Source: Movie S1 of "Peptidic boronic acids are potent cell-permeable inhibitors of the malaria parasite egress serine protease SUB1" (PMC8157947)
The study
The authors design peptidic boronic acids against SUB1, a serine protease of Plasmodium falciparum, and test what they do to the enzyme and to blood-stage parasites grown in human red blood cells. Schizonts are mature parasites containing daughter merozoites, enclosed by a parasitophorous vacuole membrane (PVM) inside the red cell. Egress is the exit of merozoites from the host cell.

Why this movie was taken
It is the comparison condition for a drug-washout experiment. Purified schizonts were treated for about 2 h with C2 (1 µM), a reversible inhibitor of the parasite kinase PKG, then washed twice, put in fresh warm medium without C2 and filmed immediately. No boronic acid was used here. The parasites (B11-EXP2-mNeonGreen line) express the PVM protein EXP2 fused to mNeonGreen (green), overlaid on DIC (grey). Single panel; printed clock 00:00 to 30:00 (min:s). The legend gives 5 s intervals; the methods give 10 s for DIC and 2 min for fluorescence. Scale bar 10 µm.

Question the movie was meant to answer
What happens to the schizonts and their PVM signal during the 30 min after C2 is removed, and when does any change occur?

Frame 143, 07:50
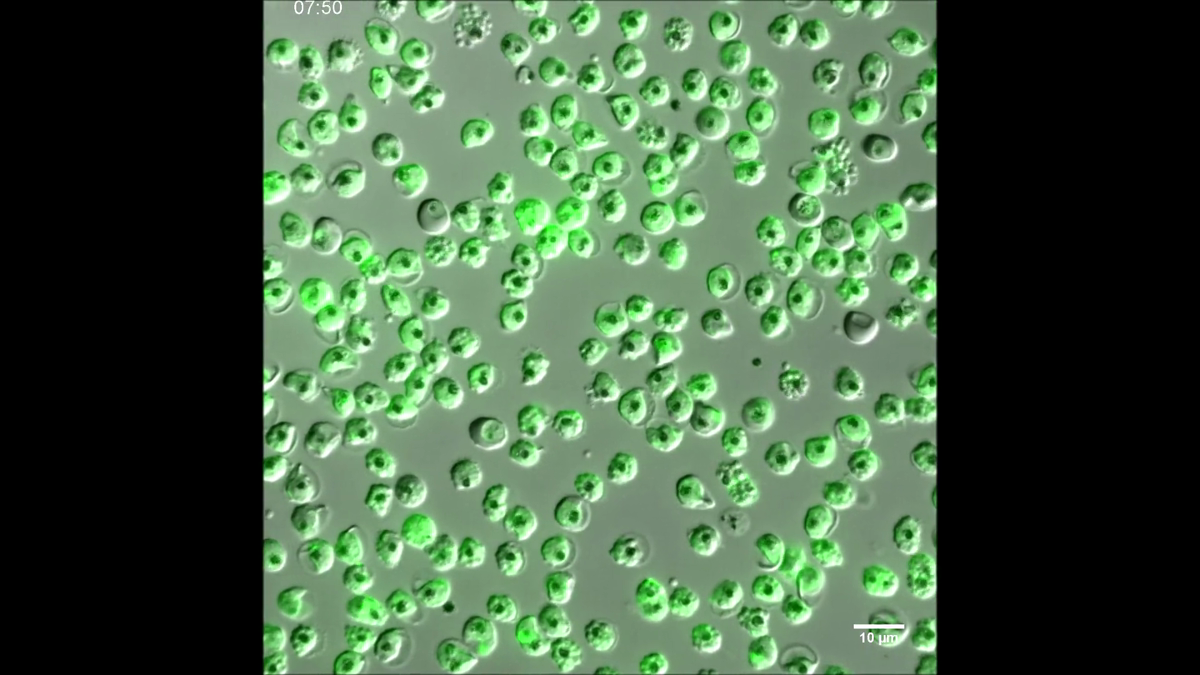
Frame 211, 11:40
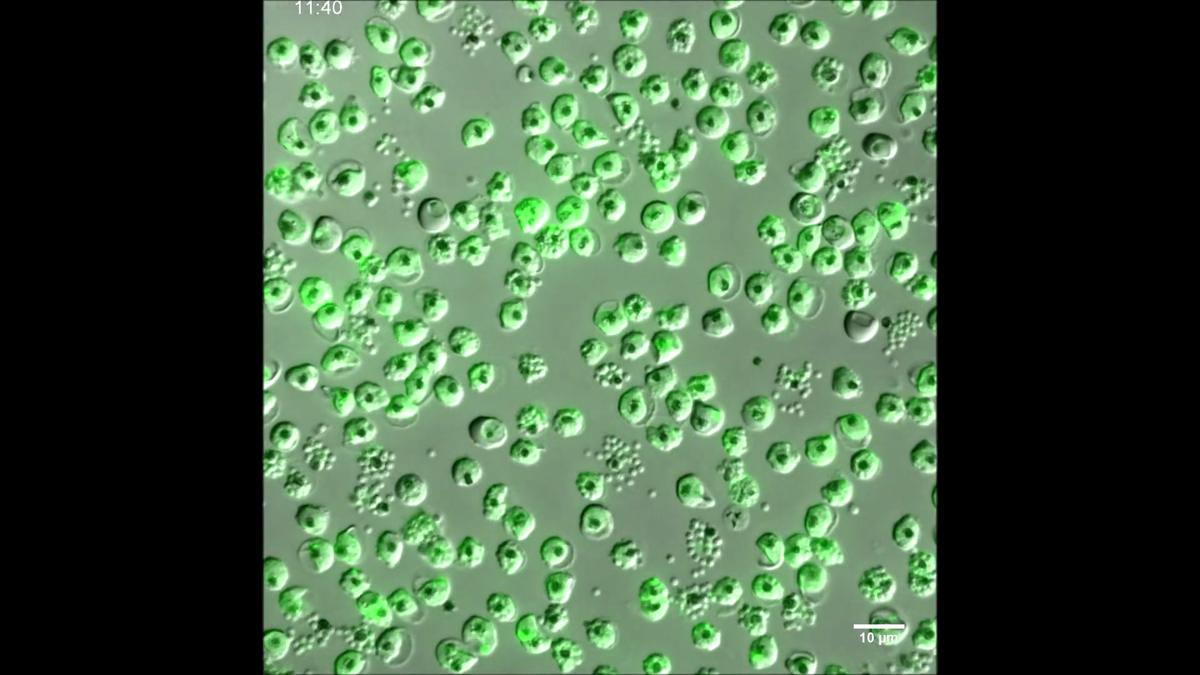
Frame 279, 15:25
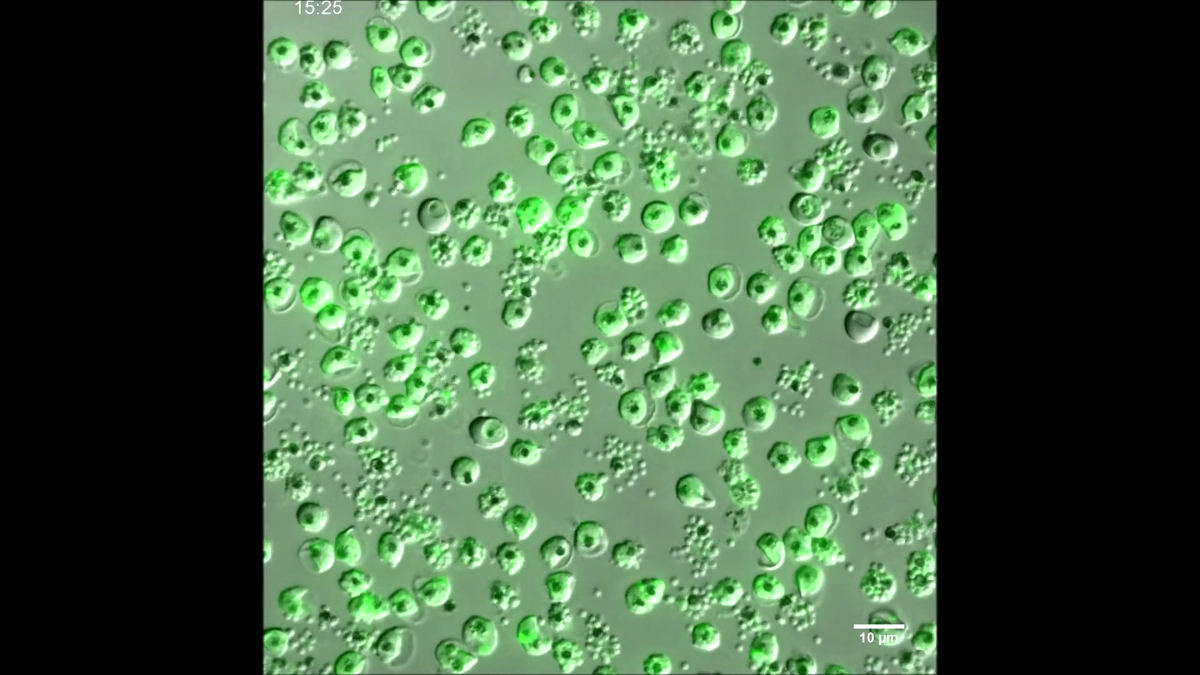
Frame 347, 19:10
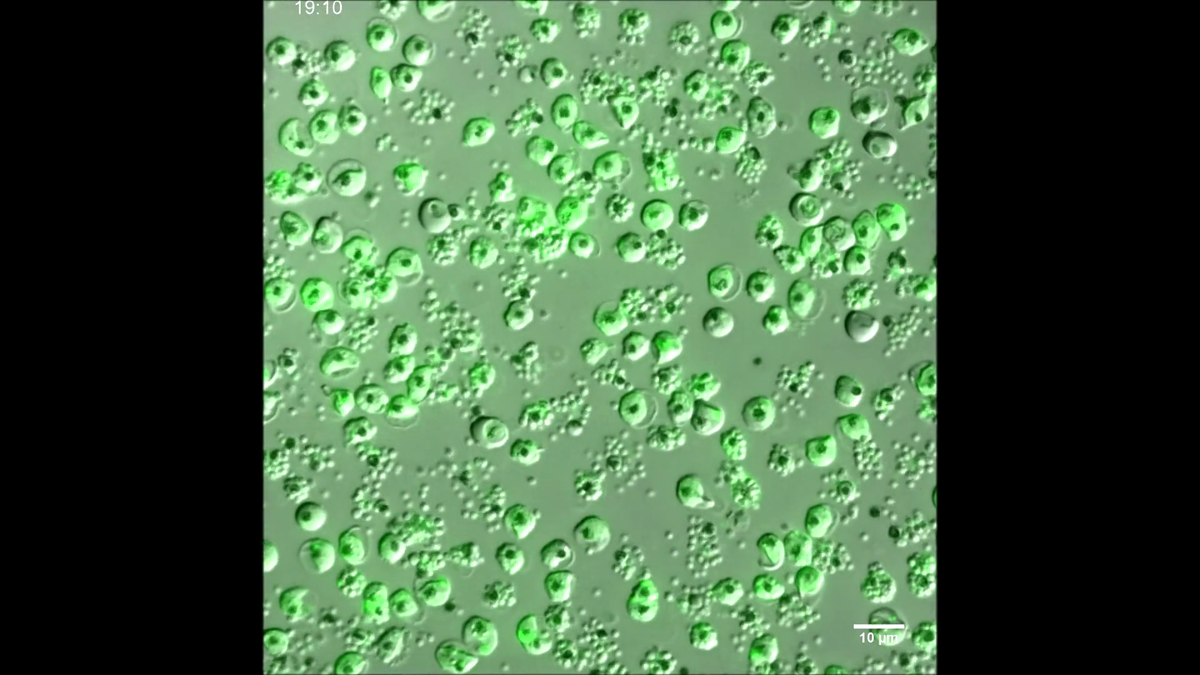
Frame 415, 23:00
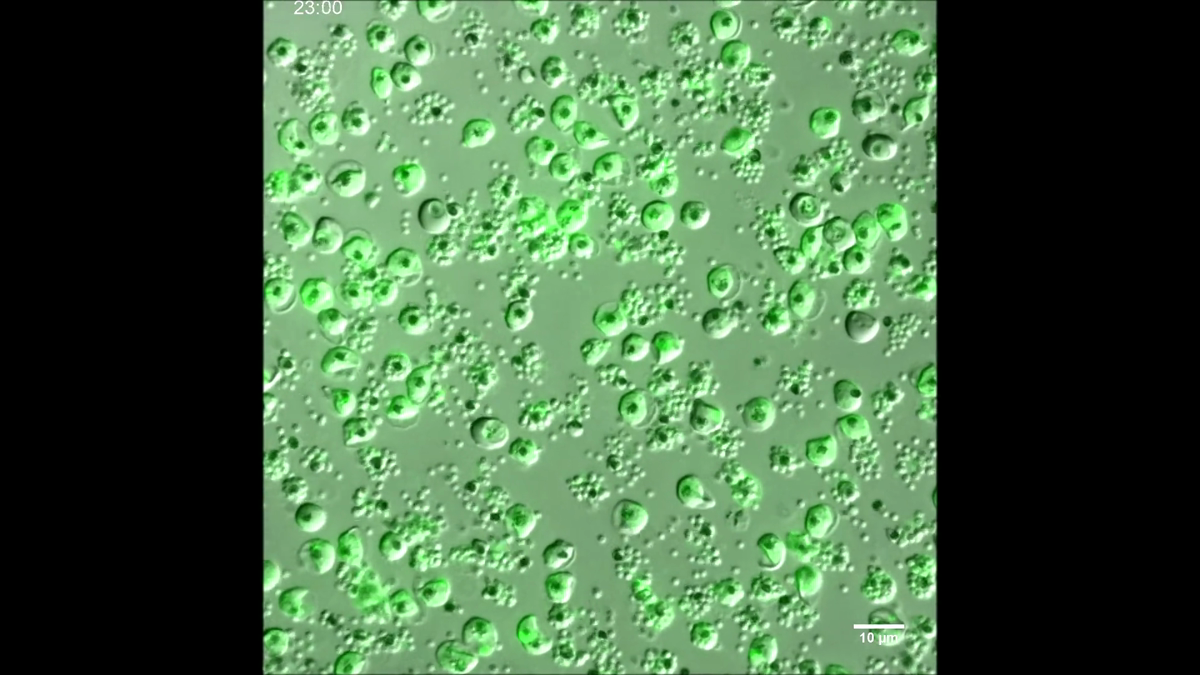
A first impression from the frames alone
A brief diffuse EXP2 cloud surrounds one opening cluster and is gone in the next 5 s image. Seen: at 15:20 a soft EXP2 haze surrounds this cluster and extends beyond its merozoites. At 15:25 the haze is absent and the merozoites are distinct. Established: EXP2 is a membrane protein, so large PVM sheets should not spread this fast. Inference: some label may leave as very small vesicles or as a freed, soluble mNeonGreen fragment, expelled when the host cell opens. This could be a directly visible source of the brightening medium. A passing out-of-focus labelled cell or fragment is the main alternative.

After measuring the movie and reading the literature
Green egress cloud is probably a channel-timing mismatch
A faint green cloud beside one bursting malaria-infected cell is probably the cell's own label seen slightly later than the grey picture it is laid over, so the green shows the cluster already moved while the grey still shows the old position.

When a malaria schizont finishes its cycle, the vacuole membrane breaks first and the red-cell membrane later; in between the merozoites sit as a rosette. The one cluster at issue follows this order. Its EXP2 signal is bright until about frame 232, is lower with a rosette outline by frame 241, and the rosette shifts and loosens at 15:25. At 15:20 a soft green patch lies beyond its upper-right edge. The first reader saw it vanish within 5 s and proposed soluble label or vesicles.

Seen: the patch is real but does not vanish. Green there goes from 11 to 34, then 25 at 15:25 and about 20 for the next minute. What changes is the grey picture, where merozoites arrive on top. At 15:20 the DIC still matches the previous image (0.88) and not the next (0.09), while the green has moved about 6 pixels to the cluster's next position.

Inferred: the channels were exposed in turn. The test is whether green leads DIC elsewhere. It does in 2 of 2 movies, at 390 of 514 and 236 of 318 sites, with whole-field jumps removed and in both parts of the frame-repeat pattern. The blue-against-red control is symmetric. The effect is small, and in the least-moving sites weaker.

Against this reading: egress events give little direct support. Green was first in 14 of 40 by threshold, DIC in 2, but only about 2 of the 14 are clear by eye. There is also a one-image surplus of local green (14,257, 21,550, 17,954), and a weak transient beside other events. Clipping and movement may explain both; this was not shown.

A true order of events therefore survives as a minority view: vacuole membrane pushed out first, merozoites after. PMC5824807 describes just that in P. berghei gametocytes, so even if true it would be a new case of a known kind. Freed soluble protein is less likely, because the patch stays put and a few micrometres wide (physics, not measured here).

Fig. 4, the supplement and Methods passages do not mention the haze or exposure order, and their intervals conflict. The 2026 EXP2 study shows no such cloud in the passages read.

Conclusion: for this 1 cluster, an overlay-timing artefact is the best-supported but unproven cause. Raw files with per-channel time stamps would decide. Until then one-image differences between green and grey in this movie should not be read as biology.

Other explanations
(a) EXP2-labelled PVM remnant or vesicles pushed out of a red-cell opening just before the merozoites move, then staying nearby (about 14%). For: the green is one-sided, precedes the DIC shift, and the cluster then moves toward it; PMC5824807 reports PVM vesicles discharged through a single red-cell pore in P. berghei gametocytes. Against: does not explain the field-wide lead, also present in S2. The two may both act. Untested; needs raw time stamps.

(b) Freed soluble mNeonGreen, the first reader's second idea (about 5%). For: one-image surplus of green; in 40 events the 16 to 22 px band has a small transient, median +1.0 and 90th percentile 4.6, against -0.1 and 0.6 at the same sites at other times, though a timing mismatch or movement makes the same signal. Against: most focal green stays in the box; outer bands rise only 0.7 to 1.2; a freely diffusing protein would spread many µm in a second (established physics).

(c) Passing out-of-focus labelled cell (about 6%). For: a blurred ring, then a particle, pass above the cluster in DIC at frames 270 to 276. Against: they carry little green, and the green stays put.

(d) Compression (about 5%). Against: the box value (34.4) exceeds both neighbours, so it is no blend; luma shows it too; 277 is not at the resets near frames 250 and 500. A codec effect on the small lag correlations is not wholly excluded.

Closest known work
PMC13183284 (opened in passages), nearest for the reporter: EXP2-mRuby3 in P. falciparum at 30, 4 and 2 s after PKG-inhibitor washout; PVM ruptures at one site, egress about 7 min later. Same: reporter, stages. Different: no diffuse EXP2 cloud at host-cell opening and no channel-delay analysis in the passages read.
PMC5824807 (opened in passages), nearest for the biological rival: PVM vesiculates and vesicles leave through one red-cell pore in P. berghei gametocyte egress; its introduction cites PVM rupture into multilamellar vesicles in merozoite egress. Different stage and species, no EXP2 fluorescence.
PMC3564835 (opened in passages): soluble Fluo-4 leaks after red-cell poration and before rupture. Different label.
Ref. 23 of the source (Glushakova et al., EXP2 imaging) was not found or read.
Left as new: nothing biological; only a caution that the two channels of this movie are not simultaneous.

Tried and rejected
One-image green transients over the field: hundreds in both movies (931 and 2,599), dominated by settling cells and whole-field changes, not specific. First event lists mixed wobbling cells with egress. Threshold counts of green-first events: kept as numbers but demoted after viewing them. Radial profiles: 3 of 40 events exceed +6 outside 16 px; of these, (890,407) looks like green leading DIC, the other two (527,259 and 406,77) were viewed and show no clear cloud. Failed runs: a check (missing module), a check (no output; rerun as). Background green rises in S1 (10th percentile 24 to 51) and not in S2, but cannot be tied to this event.

